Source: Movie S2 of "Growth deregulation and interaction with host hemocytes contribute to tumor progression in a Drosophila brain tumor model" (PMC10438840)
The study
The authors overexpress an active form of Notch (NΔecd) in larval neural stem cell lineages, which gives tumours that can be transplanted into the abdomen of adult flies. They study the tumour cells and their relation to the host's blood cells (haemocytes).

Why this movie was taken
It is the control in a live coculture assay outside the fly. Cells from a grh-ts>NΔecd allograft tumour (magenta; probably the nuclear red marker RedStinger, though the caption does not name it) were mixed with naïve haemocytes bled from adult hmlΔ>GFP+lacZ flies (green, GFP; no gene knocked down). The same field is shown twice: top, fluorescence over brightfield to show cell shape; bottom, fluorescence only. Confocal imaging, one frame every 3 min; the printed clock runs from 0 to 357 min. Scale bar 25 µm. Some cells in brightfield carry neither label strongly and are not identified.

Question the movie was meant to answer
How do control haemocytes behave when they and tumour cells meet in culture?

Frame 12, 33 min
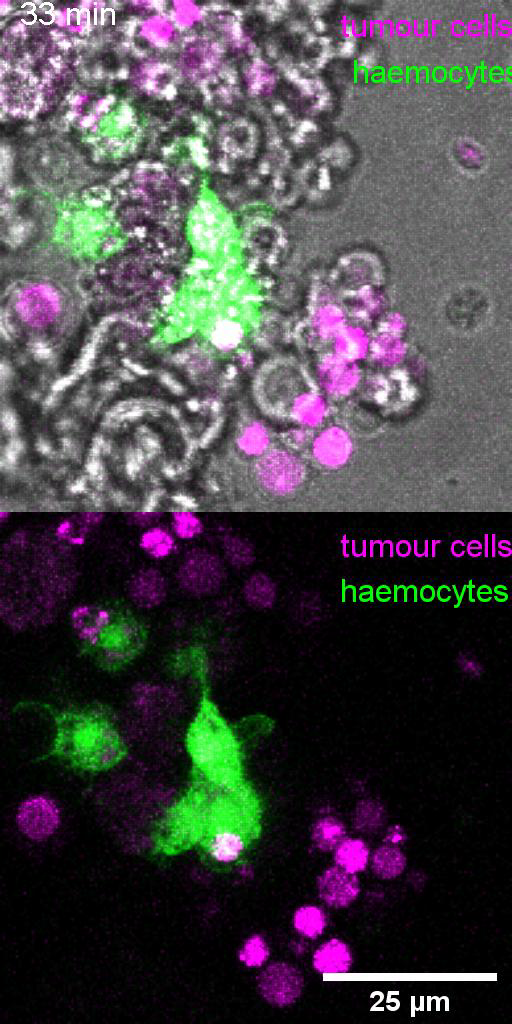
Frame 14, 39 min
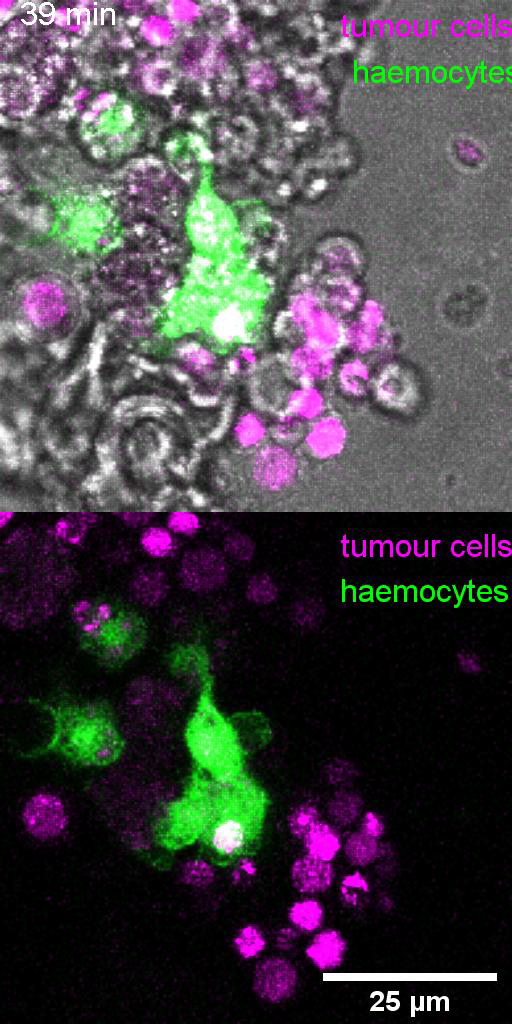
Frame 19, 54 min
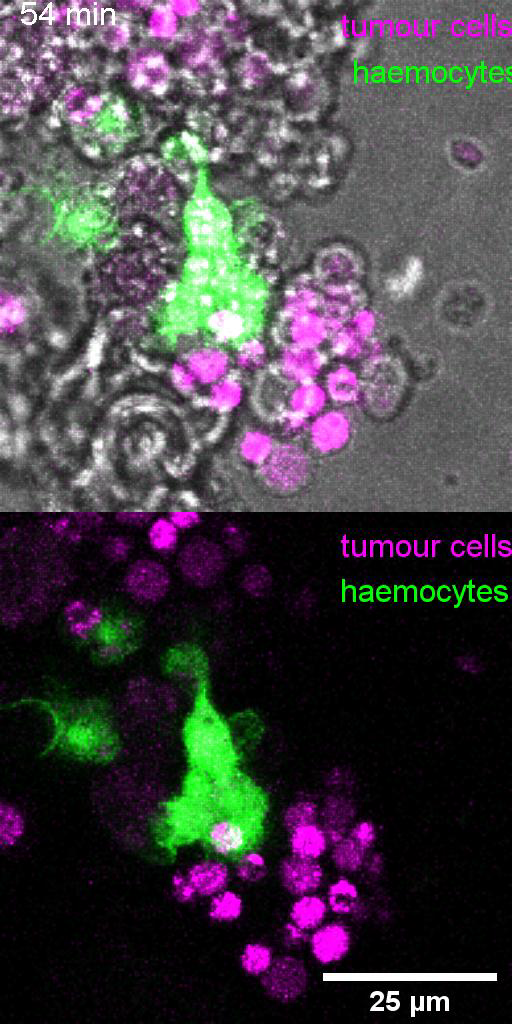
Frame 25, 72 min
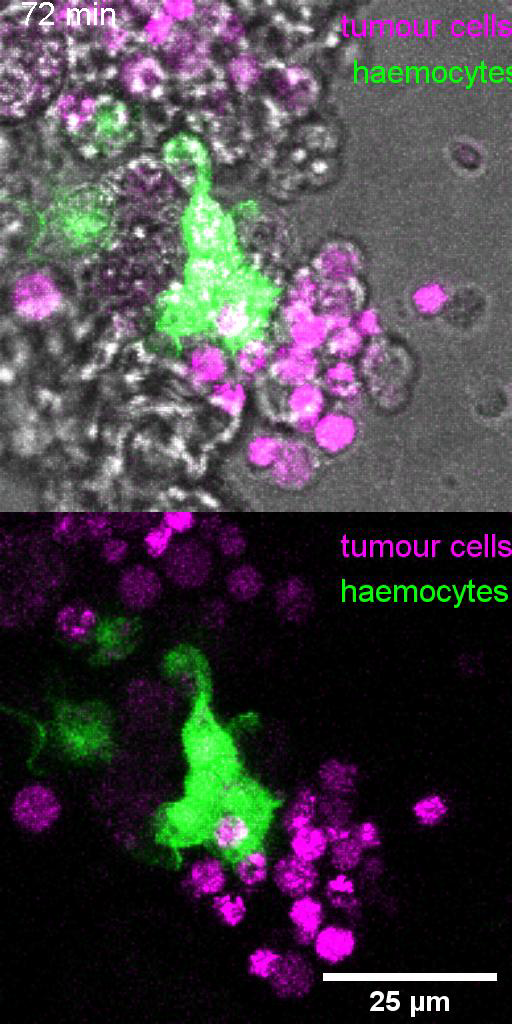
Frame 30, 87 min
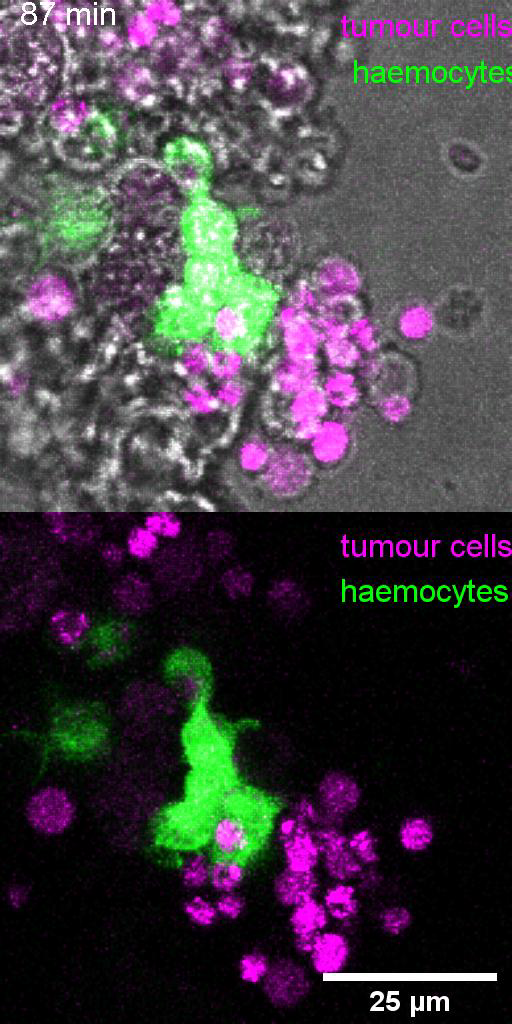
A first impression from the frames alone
The enclosed tumour body keeps its nuclear marker, and even broadens slightly, for more than five hours. Frames: the body is enclosed at 27-33 min and is still clearly labelled at 357 min. It measures about 4 µm across before capture and about 5 µm later, so it does not shrink or condense. Knowledge: corpse phagosomes normally acidify and shrink, but DsRed-type proteins resist acid and proteases. Inference: maturation may be stalled, the marker may outlast a digested cell, or the cargo may be an intact cell resident in the vacuole (entosis-like). The dark ring could then be the tumour cell's own unlabelled cytoplasm around its labelled nucleus, an alternative to the notes' spacious phagosome. One event only.

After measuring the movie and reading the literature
Swallowed tumour cell nucleus stays whole for hours
In one filmed case, a tumour cell swallowed by a fly blood cell kept its labelled nucleus as a single round disc, without shrinking, for about five hours, but nothing in the film tests whether that cell was alive or being digested.

The tests that would decide the interpretation (z-stacks, tumour membrane marker, LysoTracker or Lamp1, viability reporter) do not exist in these files and could not be run. What follows is one well-resolved event.

A haemocyte in this control movie captures a tumour cell at its lower edge and closes around it. I followed the labelled body through all 120 frames. It stays a single round, speckled disc. Its diameter goes from about 4.3 to 4.7 um, so it does not shrink; the gain is smaller than the first reader claimed and is shared by a free nucleus and a second enclosed body, so focus and declipping explain it.

Its red signal falls by about 23%. The median of the few free nuclei falls by about 25%, but single free nuclei disagree: one rises, one is flat, one falls. A modest loss specific to the swallowed nucleus is therefore not excluded, and clipping hides early loss. The second body in this movie also keeps its label.

Enclosure needs correction. At 30-48 min the body only overlaps bright GFP. A hole opens at about 51-69 min and settles at 6.2 um by 160-195 min, with GFP around 94-100% of it in 16 sampled frames, though thin at frame 90. Enclosure in one plane for about five hours is seen; a sealed vacuole is inferred. Swelling and settling into focus cannot be separated.

The dark shell, about 0.7 um thick, matches the cytoplasm of two free tumour cells. A whole cell, not yet visibly digested, is my preferred reading at about 50%. A dead corpse with a resistant fluorophore remains close behind at 35%, since a DsRed-type marker can outlast its cell. Stalled maturation and entosis are not shown.

Other movies split. In S1 one engulfed cell is still a discrete body after about four hours, by eye. In S3, with NimC1-depleted haemocytes, one smaller body shrank and lost about two thirds of its red within about 90 min, on an uneven trace. Persistence is thus not a general rule.

The paper shows this event up to 96 min (Fig. 7A) and scores contained tumour material at 4-6 h (Fig. 7C), but does not follow its fate. The nearest work I opened is live-cell engulfment in the fly testis, where nuclear DNA is degraded in 2-4 h; fly macrophages acidify apoptotic corpses in about 25 min with variable lag. What is left as new is one timed record of a tumour nucleus staying whole inside an adult haemocyte: a modest new case of a known kind.

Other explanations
(1) Dead or acidified corpse with a resistant fluorophore, 0.35. For: DsRed stability; the S1 haemocyte holds many bright red bodies; a modest extra loss is not excluded. Against: no shrinkage or loss of nuclear pattern, though this may take longer than 5 h at about 22 C. (2) Body in a deep dent above or beneath the haemocyte, not sealed in, 0.15. For: the first 20-40 min are pure overlap; rim weak at frame 90; the second body arrowed at 96 min in Fig. 7A is outside the GFP from frame 46 on. Against: 94-100% rim while GFP inside falls to about 30. (3) Entosis proper (tumour cell driving its own entry): no support; GFP filopodia and closure suggest haemocyte-driven uptake. (4) Hole opening by swelling (spacious phagosome) or by z-settling into the focal plane: not separable in one plane. (5) Broadening as biology: not needed, as a free nucleus and the second body broaden as much.

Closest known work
NEAREST: PMC9205596 (opened, passages): Drosophila cyst cells engulf live germ cells; acidification precedes DNA degradation over about 2-4 h, and a debris phagosome fades after about 5 h. Same: whole live cells engulfed, nucleus followed for hours in explants. Differs: epithelial phagocyte, LysoTracker present, degradation seen in a time when our body shows none. PMC10438840 (source, opened): same event; fate not described. PMC7612538 (opened, passages): embryonic fly macrophages take up corpses in about 5-7 min, maximal acidification about 25 min, with a variable lag before corpses shrink; apoptotic cargo. PMC5624876 (opened, passages): entosis in human tumour cells; inner cell round for about 1 h, second stage about 7 h; 4 of 13 escaped; homotypic. PMC3972680 (opened, passages): adult haemocyte phagosomes with E. coli. PMC7262594, PMC4922577 (opened, passages): engulfment modes and corpse processing; no timed fate of a tumour nucleus found. PMC5617392 (abstract only): macrophages clear live malignant B cells within hours. LEFT AS NEW: only the roughly 5 h record of one tumour nucleus staying whole inside an adult fly haemocyte.

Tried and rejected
Size gain as a specific change: rejected. Fading as digestion: not shown; the field median fades equally but individual free nuclei rise, stay flat or fall. GFP in the body at frames 11-20 as transfer, or its loss as acid quenching: not supported, since GFP equals neighbouring cytoplasm and a hole opens gradually, so z-overlap suffices. Failed controls: far-left nucleus lost in frames 21-80; 'right' and 'left below' gave no diameter in 4 of 5 and 2 of 5 bins; 'left below' dips to 80 in frames 41-60, a likely mistrack. Brightfield outline usable in 2 of 6 profiles. Searches on DsRed in lysosomes, cancer cells in macrophages and Drosophila entosis gave no direct match.

